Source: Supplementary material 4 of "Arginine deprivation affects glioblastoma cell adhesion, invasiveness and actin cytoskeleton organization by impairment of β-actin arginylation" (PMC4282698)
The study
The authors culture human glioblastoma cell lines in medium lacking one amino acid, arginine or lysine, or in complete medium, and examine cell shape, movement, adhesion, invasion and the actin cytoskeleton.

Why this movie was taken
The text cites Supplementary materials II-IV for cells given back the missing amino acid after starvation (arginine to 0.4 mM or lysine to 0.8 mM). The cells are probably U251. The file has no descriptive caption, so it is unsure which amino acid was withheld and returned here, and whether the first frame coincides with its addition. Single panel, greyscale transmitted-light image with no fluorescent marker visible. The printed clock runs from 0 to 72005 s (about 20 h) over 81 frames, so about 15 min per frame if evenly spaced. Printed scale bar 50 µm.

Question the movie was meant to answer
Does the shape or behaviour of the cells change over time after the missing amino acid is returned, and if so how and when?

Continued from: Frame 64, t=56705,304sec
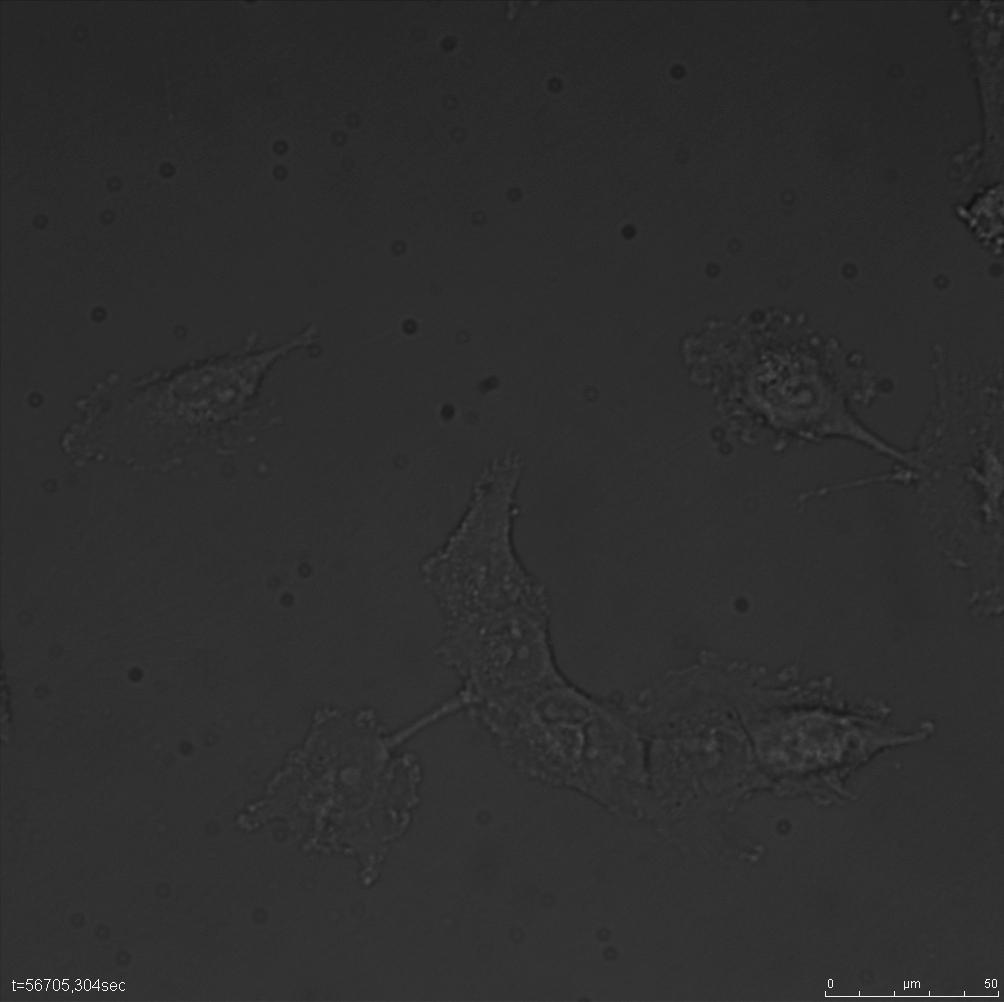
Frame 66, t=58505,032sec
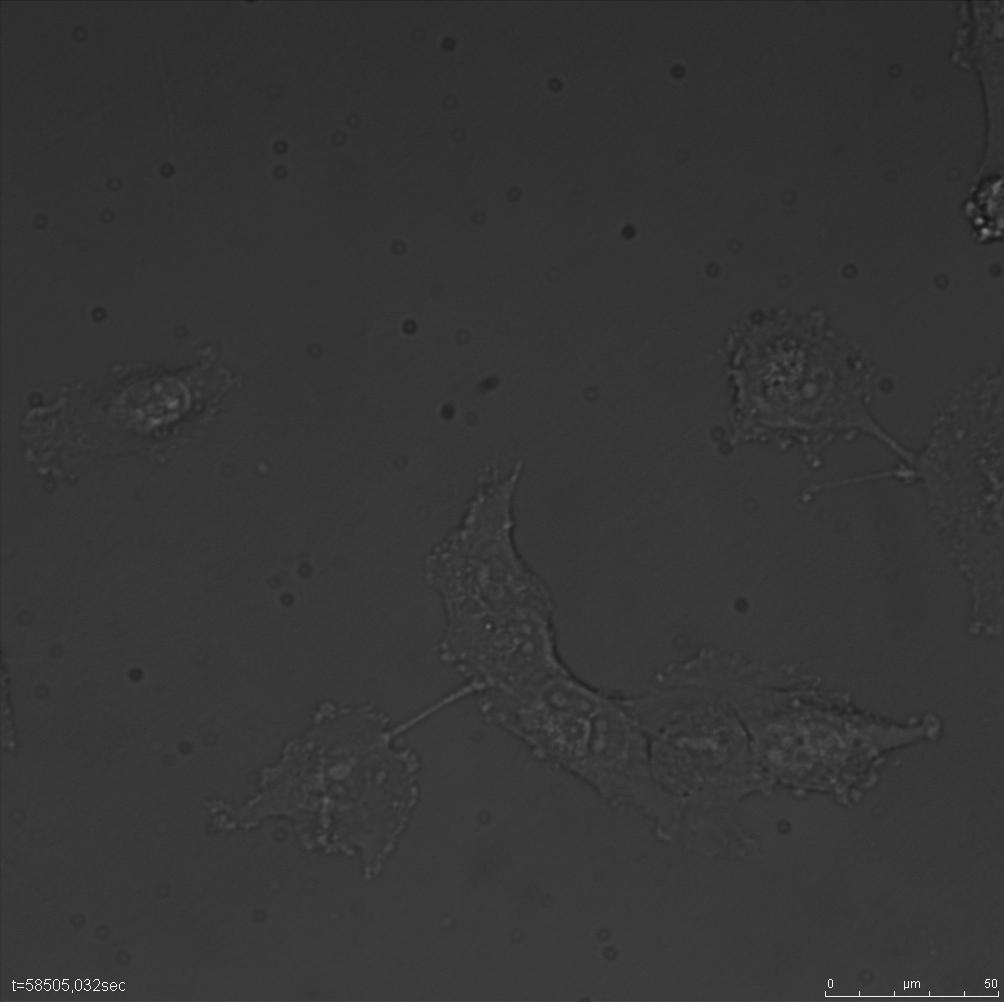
The migrating cell makes another full step, and its nucleus speeds up once the rear lets go: in the first 15 minutes the tail recoils while the nucleus advances about 5 µm and the front about 10 µm, then the nucleus covers about 11 µm to the left in the next 15 as the front nearly pauses. The front ends as a broad ruffled lamella. Rear adhesion was therefore probably a partial brake, whose failure let actomyosin pull or push the nucleus forward faster, although it was already moving.

The repolarising cell on the right does not sustain its upper-left lamella, which weakens my earlier reading. That edge withdraws about 12 µm into a steep margin as the body flattens; its stalk thins but holds. Beside it, the right-margin cell acquires a clearer lamellar edge, while the granular clump above stays condensed on its taut strand.

The bottom-left cell extends its left process about 8 µm as its tether straightens, suggesting opposing traction. The lower-right cell broadens further without dividing. Activity remains unsynchronised.

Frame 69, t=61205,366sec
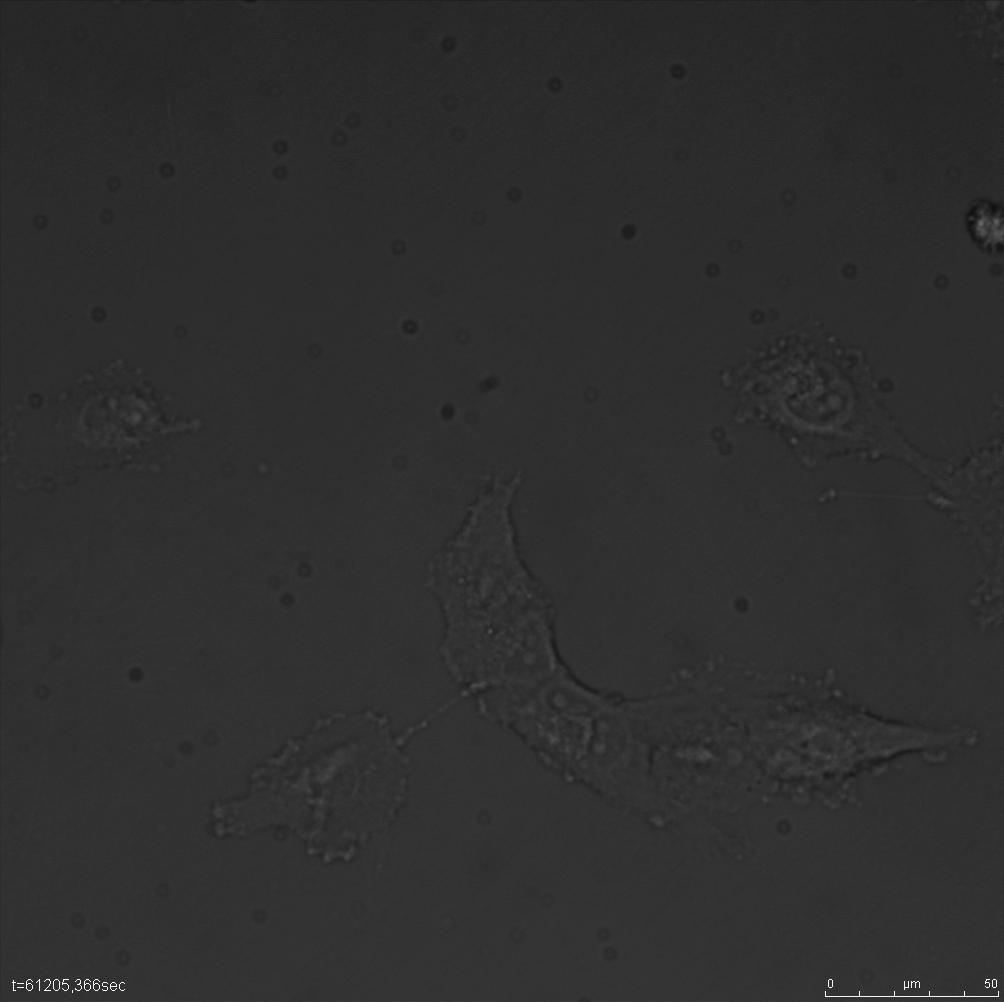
The migrating cell takes another step, and this time its nucleus moves before the rear lets go. The nucleus travels about 12 µm to the left overall, about half of it while the broad rear narrows into one tail; in the last 15 minutes the tail shortens by roughly 13 µm as the nucleus covers the other half. Tail release is therefore not required for nuclear movement but again goes with a faster step, so the rear remains a partial brake. The front has reached the field's edge.

On the right, the neighbour's lamella withdraws about 9 µm, and the stalk tip and knobbed thread move with it. The stalk is therefore probably anchored to that neighbour, not to the substrate alone. The repolarising cell's nucleus shifts toward the stalk as its body tapers that way, consistent with traction. The granular clump above, condensed and blebbed since about 3 h, loses the taut strand that tied it to its neighbour after 15 minutes and becomes bright and round; a damaged or dying cell is more likely than one entering mitosis.

The lower-right cell's tail extends steadily by about 11 µm. The bottom-left cell withdraws its lower spike as its tether thins. Activity remains unsynchronised.

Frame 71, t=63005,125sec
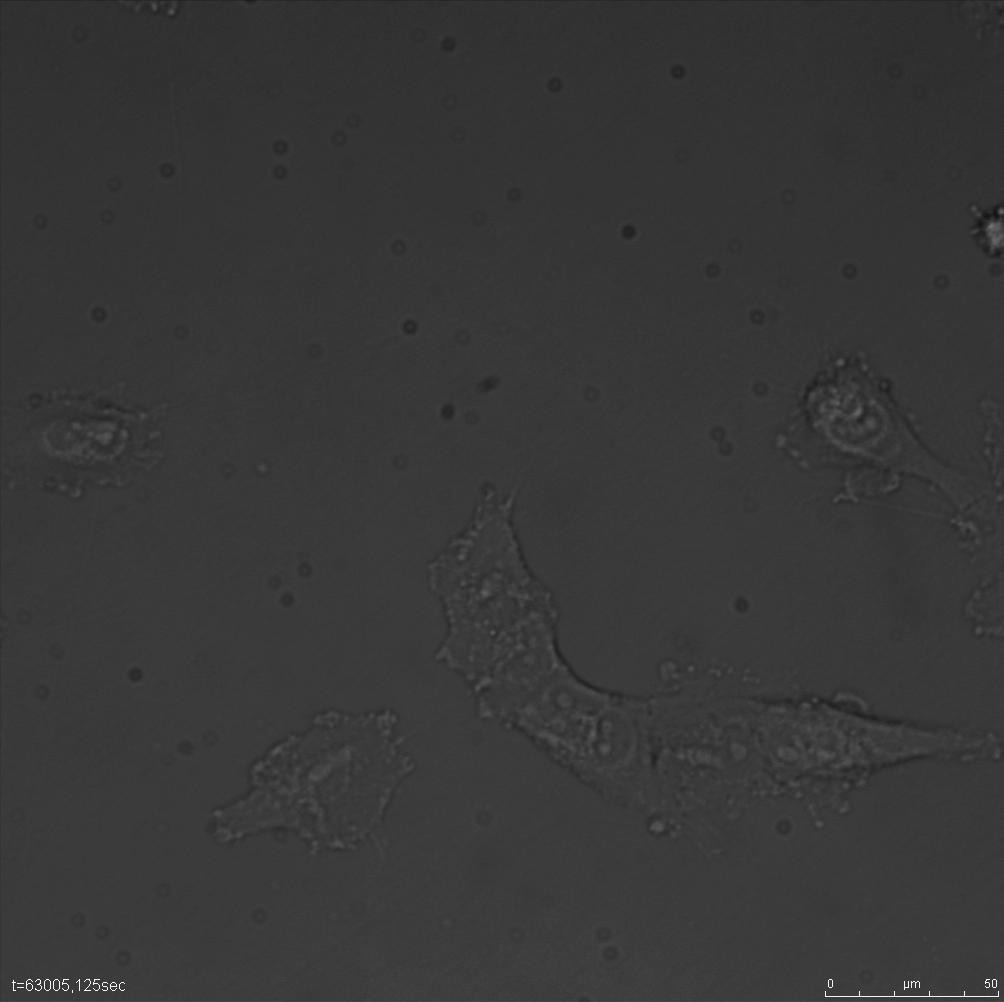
The right-hand cell moves toward its stalk, so I was wrong to treat that stalk as an old rear: polarity, or at least traction, now points toward the neighbour. Its opposite margin withdraws nearly 20 µm in the first 15 minutes, its nucleus shifts about 12 µm stalkward overall, and the stalk widens. The stalk's end moves with the neighbour's withdrawing edge, so this could be towing as much as crawling. A small ruffled lobe forms below the body in the last 15 minutes.

The migrating cell loses its tail first, leaving a blunt, spiky rear; its nucleus advances in both intervals, about 12 µm down and left.

The bottom-left cell's tether survives 15 minutes, then disappears. The body hardly recoils, so substrate adhesions probably carried most of its load. The lower-right cell's tail reaches the field edge, and a ruffled edge appears at the top. The small rounded cell becomes spikier, its fate unresolved. Motility persists at 17.5 hours, without synchrony.

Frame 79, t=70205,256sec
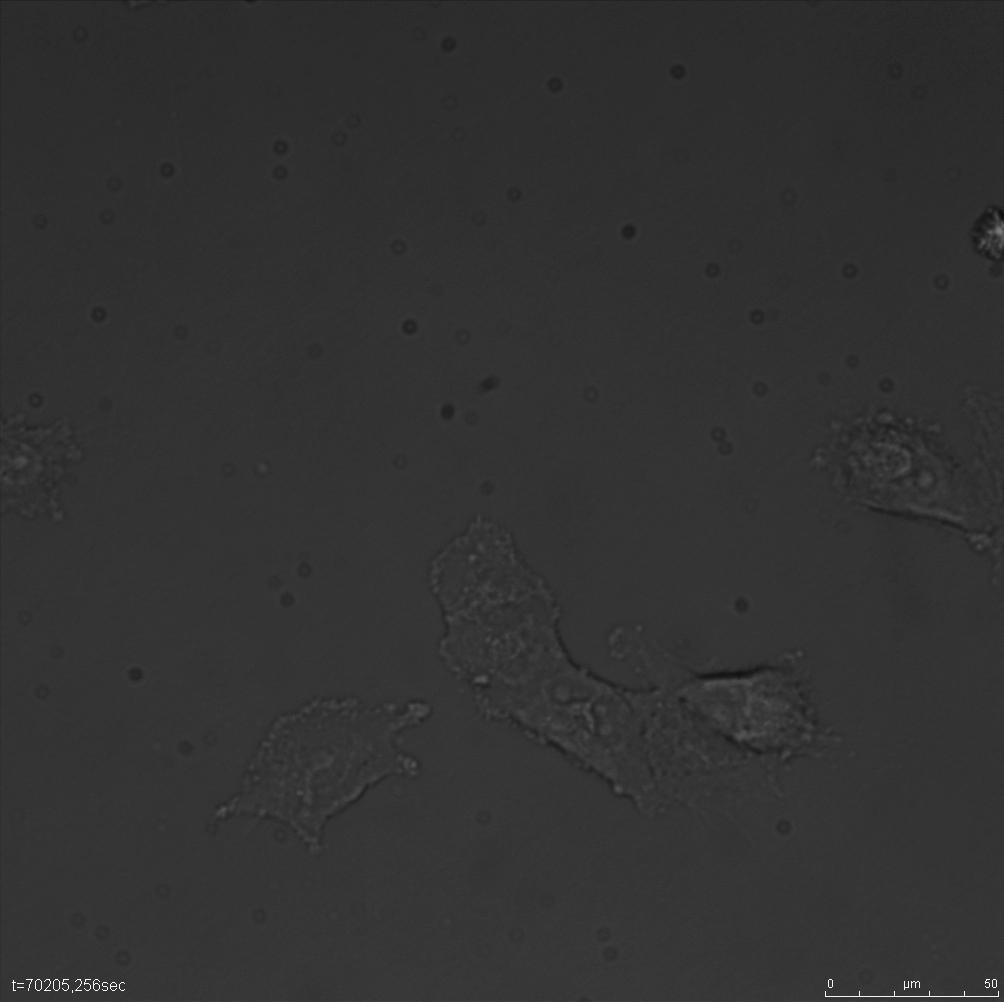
The lower-right cell reverses its long extension into contraction. Its tail first draws in gradually by about 23 µm over some 90 minutes, then the remaining 25 µm or so disappears within 15 minutes. The nucleus moves back toward the cluster and the body thickens between a steep upper edge and a spiky former tail side. This probably means the tip adhesions weakened, then failed under myosin tension, leaving short retraction fibres.

The right-hand cell's nucleus advances about 19 µm stalkward while the stalk's end moves only about 6 µm, so crawling or self-pulling now explains it better than towing. The stalk broadens into a wide contact with a taut lower edge.

The migrating cell slows to roughly 10 µm per hour as it leaves the field. The bottom-left cell flattens and pushes a knobbed prong about 10 µm toward the cluster.

The small rounded body neither divides nor respreads, and it had already been a condensed clump for many hours, so it is probably a damaged or dying cell rather than a mitotic one. Motility remains unsynchronised near 20 hours, and recovery unproven.

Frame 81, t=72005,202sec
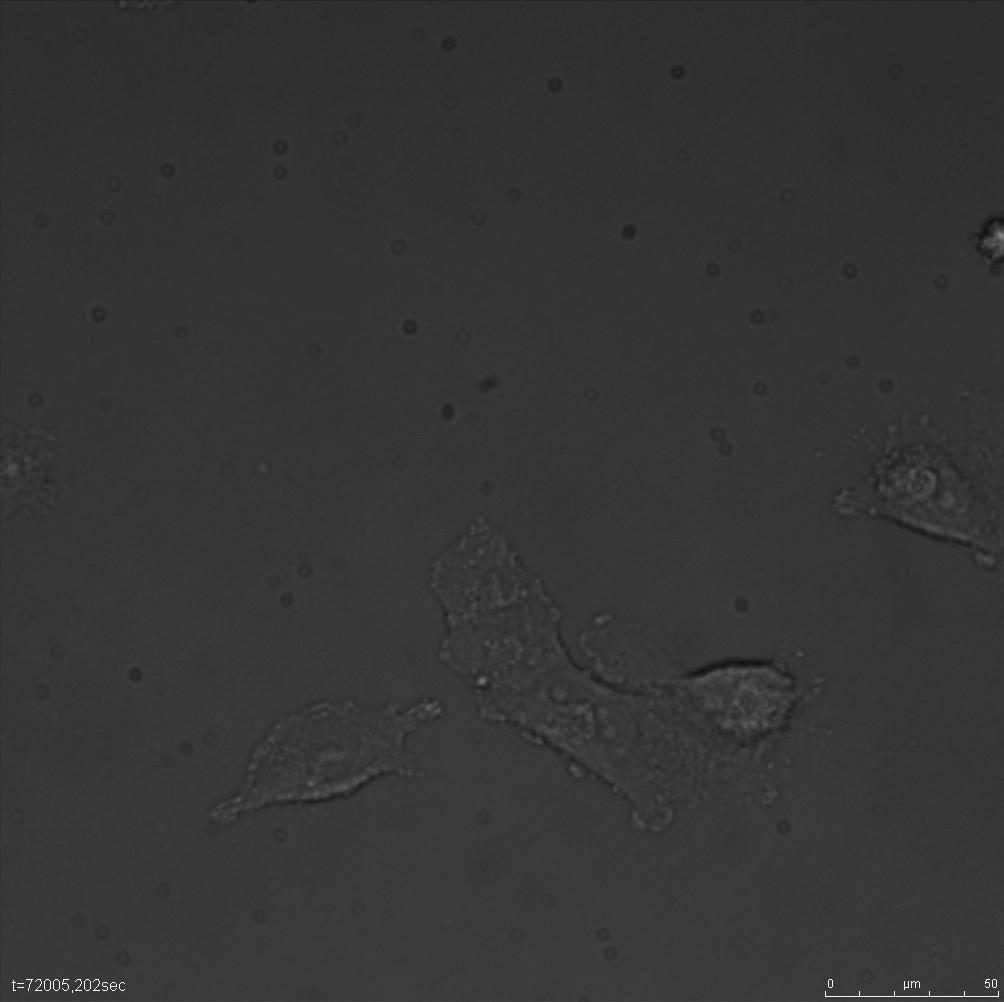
The cells end the movie still exchanging adhesion for protrusion. The right-hand cell's nucleus moves about 11 µm further toward its neighbour while the contact's outer knob barely shifts, favouring self-pulling over towing. Its rear withdraws mainly in the first 15 minutes, leaving small spots that are probably membrane remnants at old adhesions; a knobbed projection then appears at the lower rear, so rear protrusion is not fully suppressed.

The bottom-left cell loses its lower prong first, then tightens that side into a steep edge as its other prong reaches about 4 µm toward the cluster, as contraction between remaining anchors would do. The lower-right cell compacts further, while a faint ruffle-edged lamella advances roughly 8 µm into the cluster's concave notch and a lobe forms below.

The migrating cell's rear follows it out of the field. The rounded cell has not respread. Over 20 hours, contracted cells flattened reversibly and motility became clearer after the first hours. This fits recovery, but without a starved control the amino acid's role remains unproven.

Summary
Glioblastoma cells move by extending an actin-driven lamella, gripping the substrate, probably through integrins, and releasing the rear under myosin tension; amino acids support the protein synthesis this needs, and arginine-free medium roughly halves glioblastoma cell migration through pores (PMC7600648). At 0 s most cells are broad and flat with barely visible margins; one is branched, and one has a round body inside a thin lamella. The round body flattens within 15 minutes and the branched cell fills out over about 75 minutes. By about 5.75 h (20705 s) some cells are elongated and polarised, and one has already released its rear twice; two are compact ovals that later flatten without dividing, the second by about 12 h.

One cell at the top moves about 27 µm between 3 and 5.5 h, then leaves. Another loses its neighbour's process at about 6.25 h and migrates persistently, at about 22-24 µm per hour at first; its nucleus covers roughly 50 µm between 44105 and 56705 s, about 15 µm per hour, in cycles of protrusion and rear release. Several others gather into a contiguous cluster by 12 h. At 20 h the cluster persists, the migrating cell has almost left, and remaining cells still contract and protrude.

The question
Partly. Shape and behaviour do change: rapid local flattening in the first 75 minutes, polarisation from about 2–3 h, visible by 20705 s, the first full rear release and displacement at about 4–6 h, then sustained migration from about 6.25 h, shown by 44105 and 56705 s. Broad, faint cells at 0 s give way to narrower cells with defined edges at 72005 s, although focus and stage settling contribute to the early difference; the stage also drifts in the first hours of two other movies of the study. The order fits motility recovering after amino acid return, but responses are unsynchronised and retractions continue throughout. The movie lacks a starved or continuously fed comparison, and the time and identity of the addition are uncertain. It therefore shows change, but not its cause.

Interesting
First, no division is seen in 20 h, even among cells that round or compact. Starvation might have left cells arrested in the cycle; in other work U251 and U87 cells resumed proliferation when arginine returned after 48 h (PMC7600648), so the delay would be temporary. Confidence is low, because few cells are followed and many leave the field. EdU labelling, FUCCI reporters and longer imaging with fed controls would test this.

Second, the cluster cells share a continuous concave edge at 56705 s, and their internal borders are hard to trace by 72005 s. They might be joined by cadherins, with actomyosin tension along the shared edge. I am fairly sure of the sustained contact, but not of its molecules. N-cadherin and phospho-myosin staining, calcium chelation and laser cutting would test it.

Third, the migrating cell's nucleus advances whether or not the tail has let go, but faster afterwards: about 3.4 µm per 15 minutes in ordinary intervals, 5 µm in intervals with a tail release and 7 µm in the next one. Rear adhesion is therefore probably a partial brake. Confidence is moderate, limited by one cell, five releases and 15-minute sampling. Faster imaging of paxillin and a nuclear marker, with traction force measurement and myosin inhibition, would resolve the order.

